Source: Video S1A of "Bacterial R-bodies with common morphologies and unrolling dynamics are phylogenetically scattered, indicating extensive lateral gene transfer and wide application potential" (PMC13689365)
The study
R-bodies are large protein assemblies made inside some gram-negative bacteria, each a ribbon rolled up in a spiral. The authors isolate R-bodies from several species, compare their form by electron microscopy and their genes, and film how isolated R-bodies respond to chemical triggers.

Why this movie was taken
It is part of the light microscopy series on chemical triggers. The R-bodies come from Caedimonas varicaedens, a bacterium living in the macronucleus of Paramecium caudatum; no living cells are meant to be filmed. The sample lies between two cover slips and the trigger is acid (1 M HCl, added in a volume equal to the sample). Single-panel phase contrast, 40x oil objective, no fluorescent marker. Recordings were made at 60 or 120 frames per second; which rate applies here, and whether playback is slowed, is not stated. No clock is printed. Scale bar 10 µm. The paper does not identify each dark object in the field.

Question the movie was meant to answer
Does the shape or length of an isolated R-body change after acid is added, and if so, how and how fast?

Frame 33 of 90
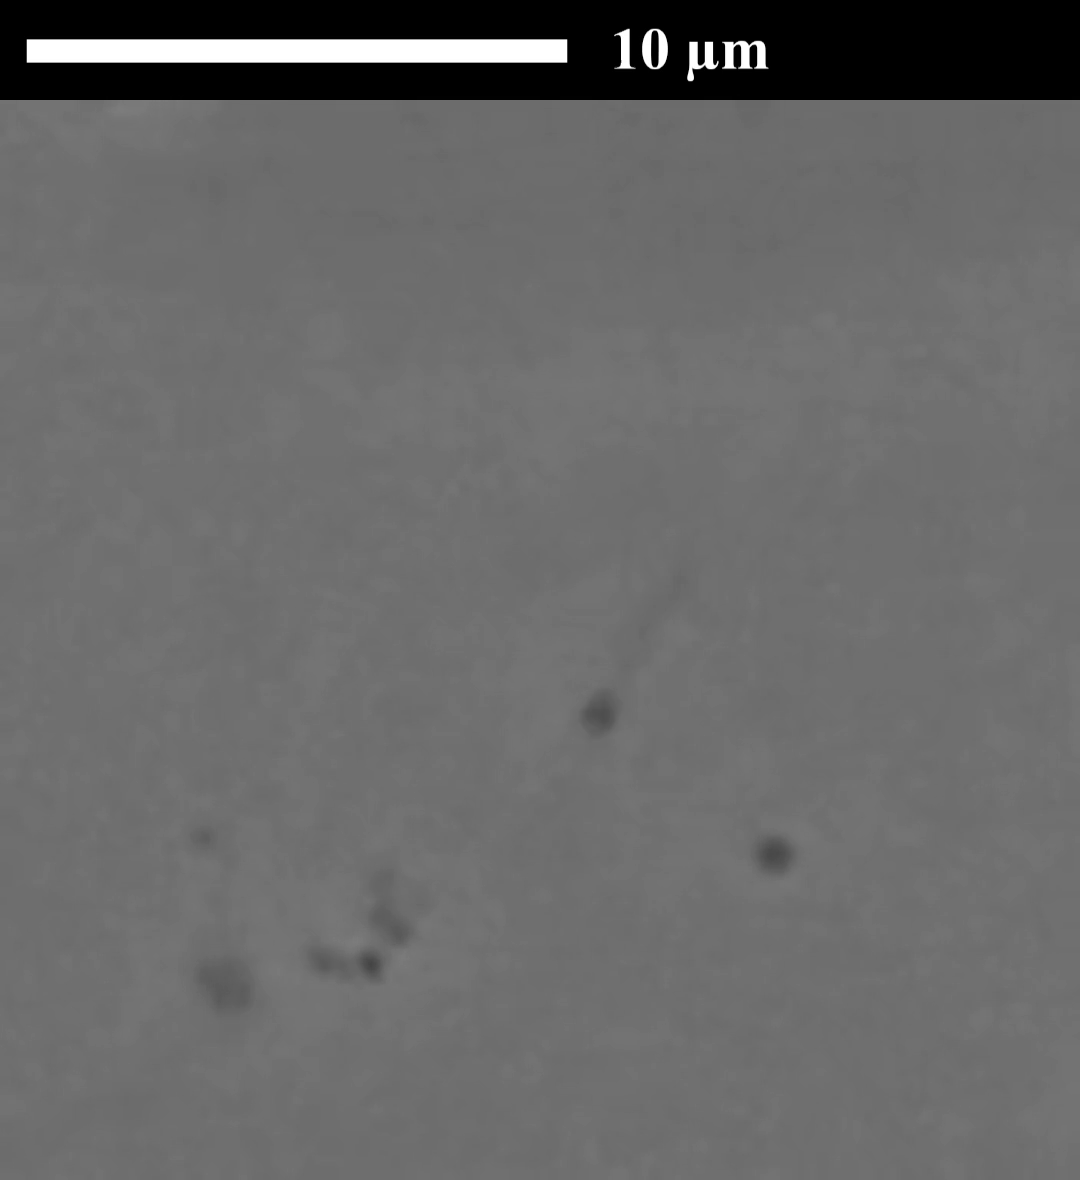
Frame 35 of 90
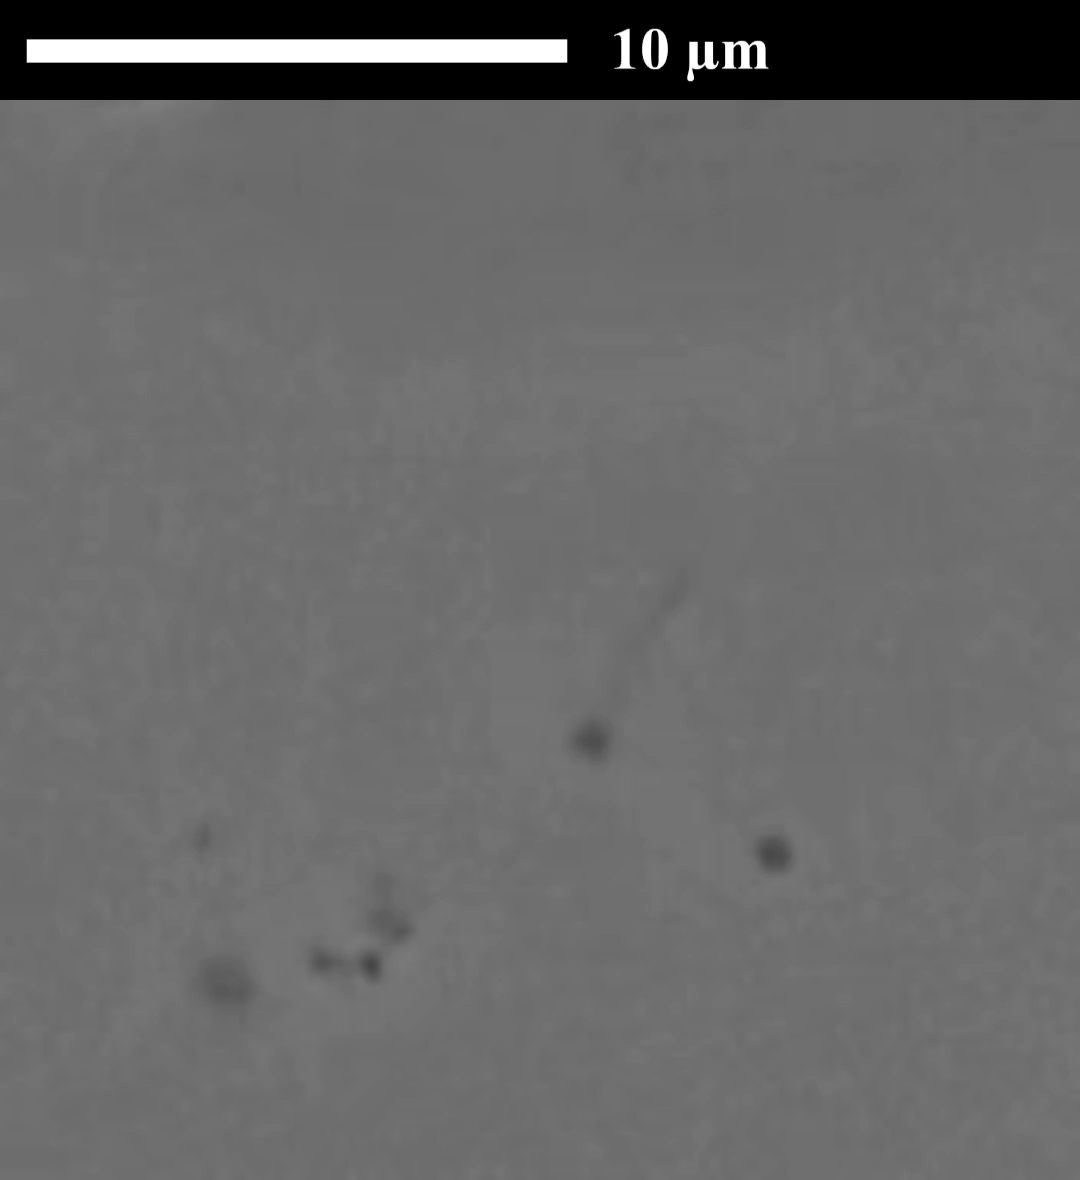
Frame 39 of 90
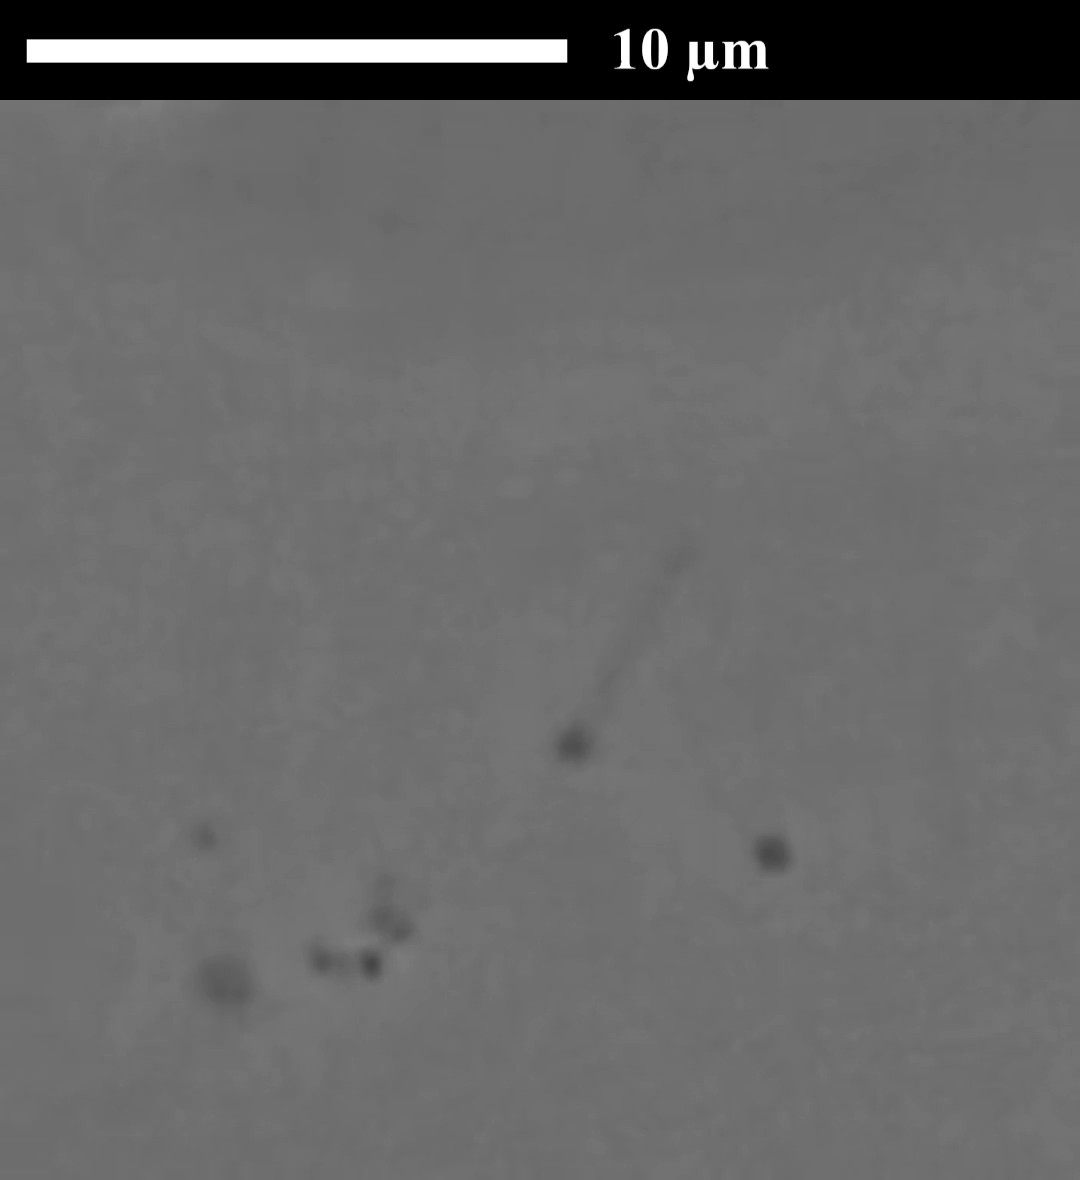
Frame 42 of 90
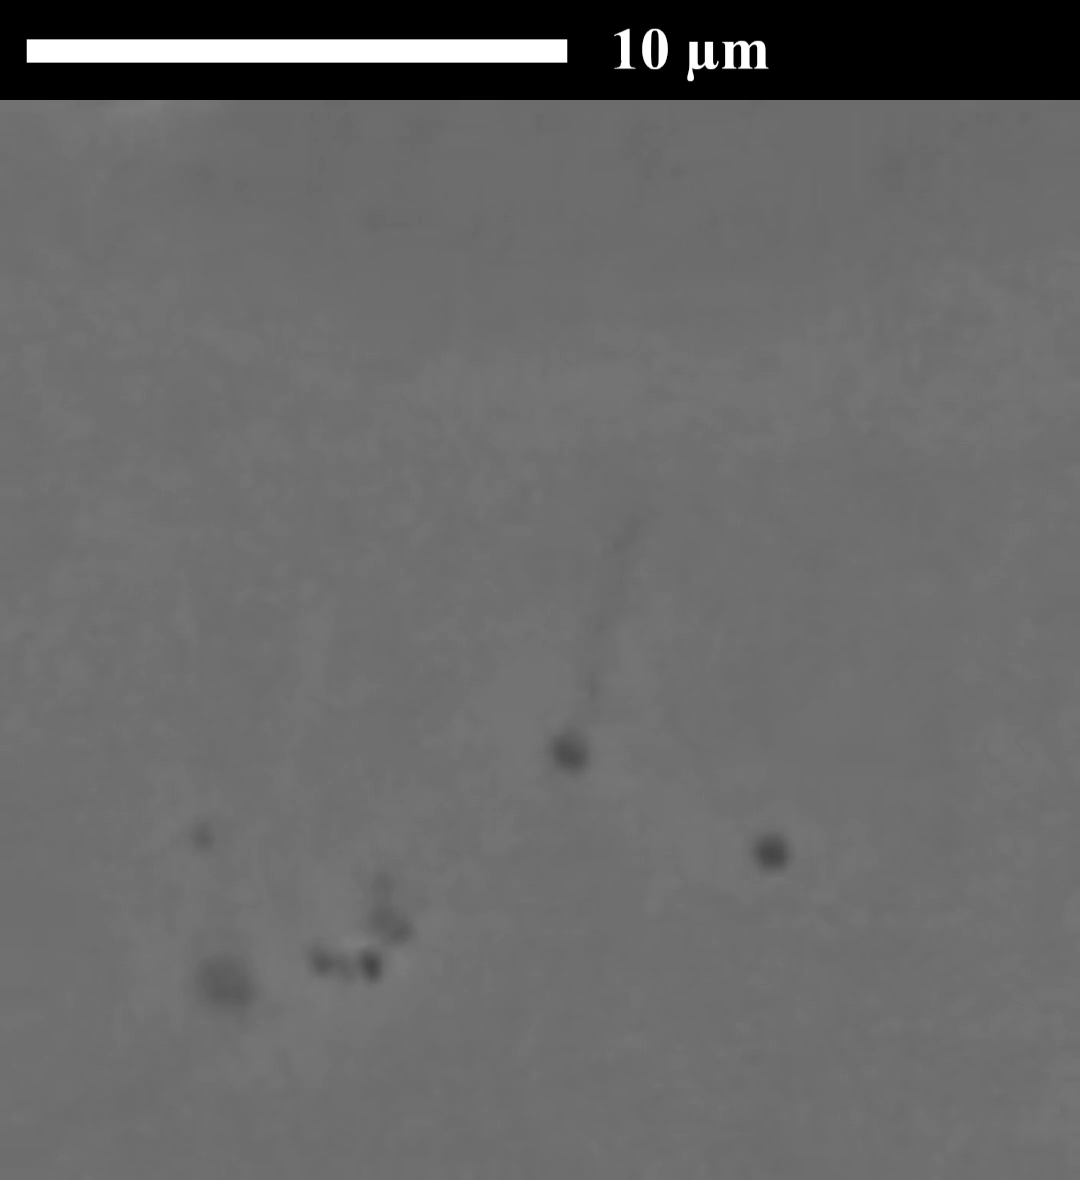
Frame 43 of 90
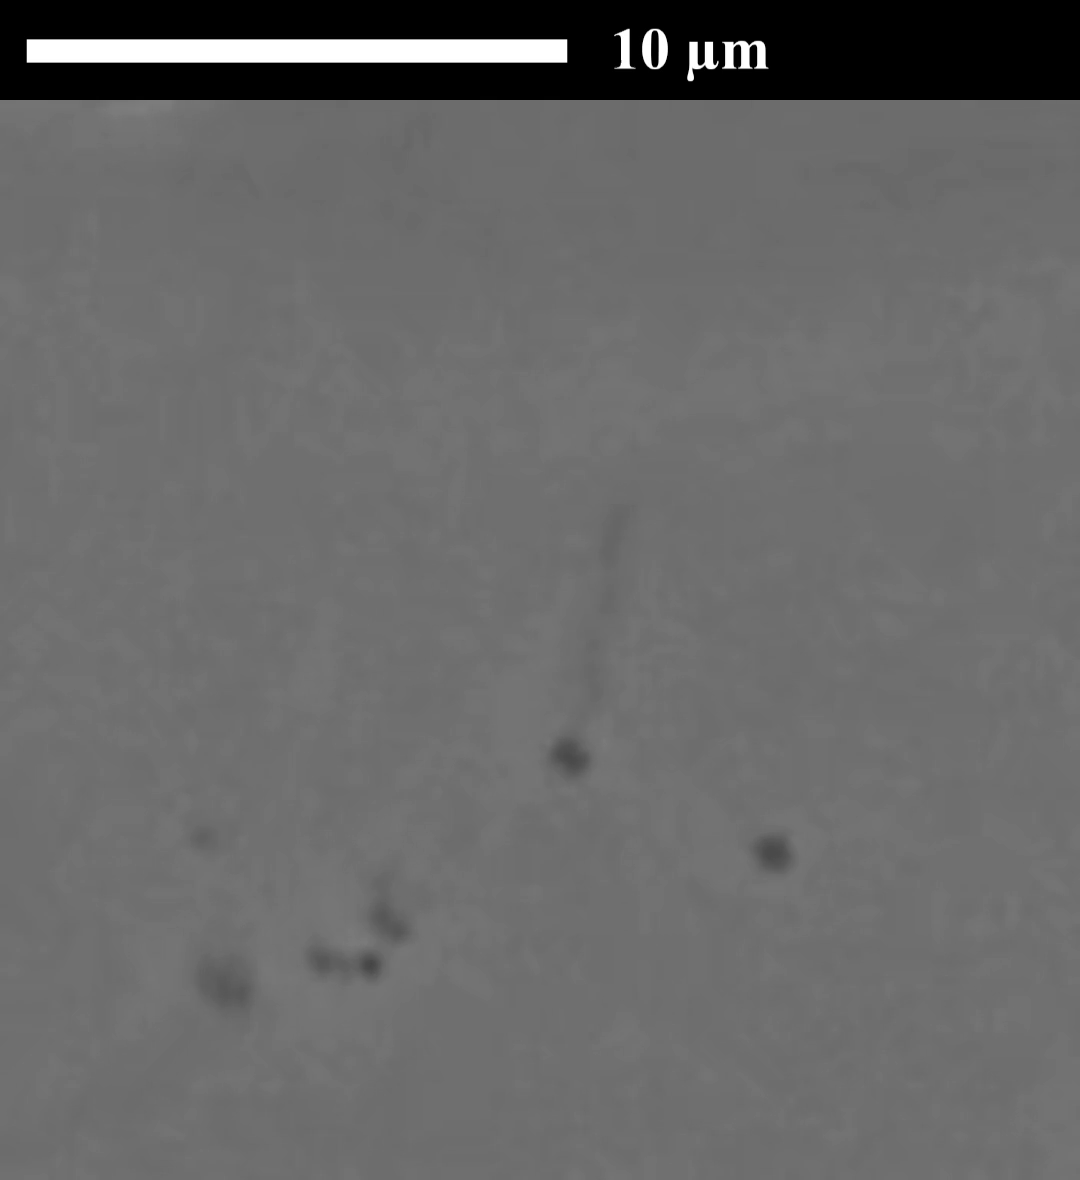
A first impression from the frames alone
Core keeps its width during roughly half of the extension, then empties almost at once. Frames: the tube reaches about 4.8-5 µm, over half its final traceable length of about 9 µm, while the core stays about 0.8 µm wide. The core then looks pale-centred at frame 52, narrows sharply at frame 53 and becomes a thin segment by frames 56-58. Inference: if turns peeled from the outside and length tracked ribbon used, a coil with half its ribbon gone should shrink to about 0.7 of its diameter, near 0.57 µm. No such shrinkage is evident, so inner turns leaving through a retained outer shell that opens last fits better. This argument is stronger than darkness, which focus also alters. Tube length may not be proportional to ribbon released, and optical blur limits width measurement.

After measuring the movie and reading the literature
Coil keeps its width until late unrolling
In one filmed bacterial protein coil, the dark rolled part kept the same blurred width while its tube grew in acid to about half its final length and then vanished within a few frames, but the light microscope is too blurred for this to show which end of the ribbon unrolls first.

First, what failed or could not be tested. The pattern repeats in 0 of 3 measurable sister movies. The only outside-unroller movie, S1F, is too faint to serve as contrast. No figure of the source paper could be opened. And a simulation shows that core width hardly separates the two mechanisms.

An R-body is a protein ribbon wound like a clock spring. The first reader noticed that in acid the coil stays the same width while the tube grows to half length, then disappears, and inferred that inner turns leave first through a retained outer shell.

In this one R-body the width observation holds. Core FWHM was 0.52-0.55 µm on its short axis through frame 51, while the tube went to about 2, then 5, then 8.8 µm. Darkness then fell from 14.5 to 4.9 in two frames, about 17 ms if the 120 fps, 4x-slowed file plays at 30 fps. The reader's 0.8 µm is a blurred footprint; EM gives 0.42 µm. The pale centre at frame 52 is not supported: darkness falls steadily outward, and the lobed texture begins at a probable codec refresh.

The inference assumed a solid coil shrinking from 0.8 to 0.57 µm. Table 1 implies about eight turns of a 7 nm sheet, which if tightly packed is a thin wall. Outside peeling of half would then change FWHM by only 0.03-0.04 µm, and a solid coil by 0.03-0.08 µm. A neighbouring dot that later lost focus widened by more than 0.1 µm, so focus could hide this. The sharper frames 43-45 still show no shrinkage, leaning towards inside unrolling without establishing it.

Other coils disagree in part. In S1B the core narrows early; in S1C a knob persists in 3 of 3 coils but loses two thirds of its darkness at once. In S1D the core narrows on the first jump, then stays constant, although the paper lists that species as an inside-unroller.

The source paper already reports inside telescopic unrolling for this species, against an older assignment it cites. What I did not find described is a pause near 5 µm followed by sudden release. That rests on one event, could partly be a tip out of focus, and needs uncompressed recordings of many coils at fixed focus. Cause and mechanism of the late release are untested.

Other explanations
1. Outside peeling hidden by blur and a thin-walled coil: about 0.2. For: Table 1 gives diameter 0.42 µm, length 8.21 µm, 1.04 per turn (printed mm, read here as µm) and lamella 7.2 nm, hence about 8 turns and, if tightly packed, a wall of only about 57 nm. Removing half the turns from outside takes the diameter from 0.42 to 0.36 µm. Simulated FWHM change is only -0.03 to -0.04 µm, and for a solid coil -0.03 to -0.08 µm, not 0.8 to 0.57. Against: measured change is +0.01 to +0.03 µm, and EM supports inside unrolling. Turn spacing is unknown, so the 8-turn estimate is inference.

2. Defocus offsetting real shrinkage: possible in frames 33-41, less likely in 43-45; it fits either mechanism.

3. Length not proportional to ribbon used: likely. Core darkness at frames 42-51 is 82-90% of its earlier value, but phase-contrast darkness is not linear in mass, and S1B and S1C do not show the same retention.

4. Codec artefact: explains the lobed, pale-centred look at frames 50-52, not the flat width or the loss at 52-53.

5. For the apparent pause near 5 µm: the tip leaving focus rather than a true pause. Not excluded; the tube is faint and blurred at frames 53-64.

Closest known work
Nearest: PMC13689365 (source, opened): same R-body and movie, reports inside telescopic unrolling from EM. Left over: the core-width time course and the late release in one event, not found in the passages read. It also cites Pond et al., who assigned Type 51 to inside and Type 7 to outside unrolling; a search did not find that review, so it is known only through the source.
PMC8322103 (passages opened): P. aeruginosa R-bodies seen by SEM coiled, partly and fully extended (about 450 nm to 5.5 µm); fixed, another species, no core-width time course in the passages seen.
PMC3583457, PMC5527310, PMC13430693: search results only, not opened.

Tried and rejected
A first fit used wrong coordinates and was discarded. Automatic tracking of S1D after frame 150 and of S1C bodies after extension failed and was redone with hand-set positions (S1D a check, S1C). Mass balance of tube plus core was rejected: apparent tube mass rises from 11-16 to 25-27 with focus. Automatic final length at frames 58-77 was mostly too short because the tube was faint and blurred. S1F was unusable: faint in a check and over-brightened in a check. S1C knob widths after extension are noisy (0.48-0.88 µm) and partly out of focus.

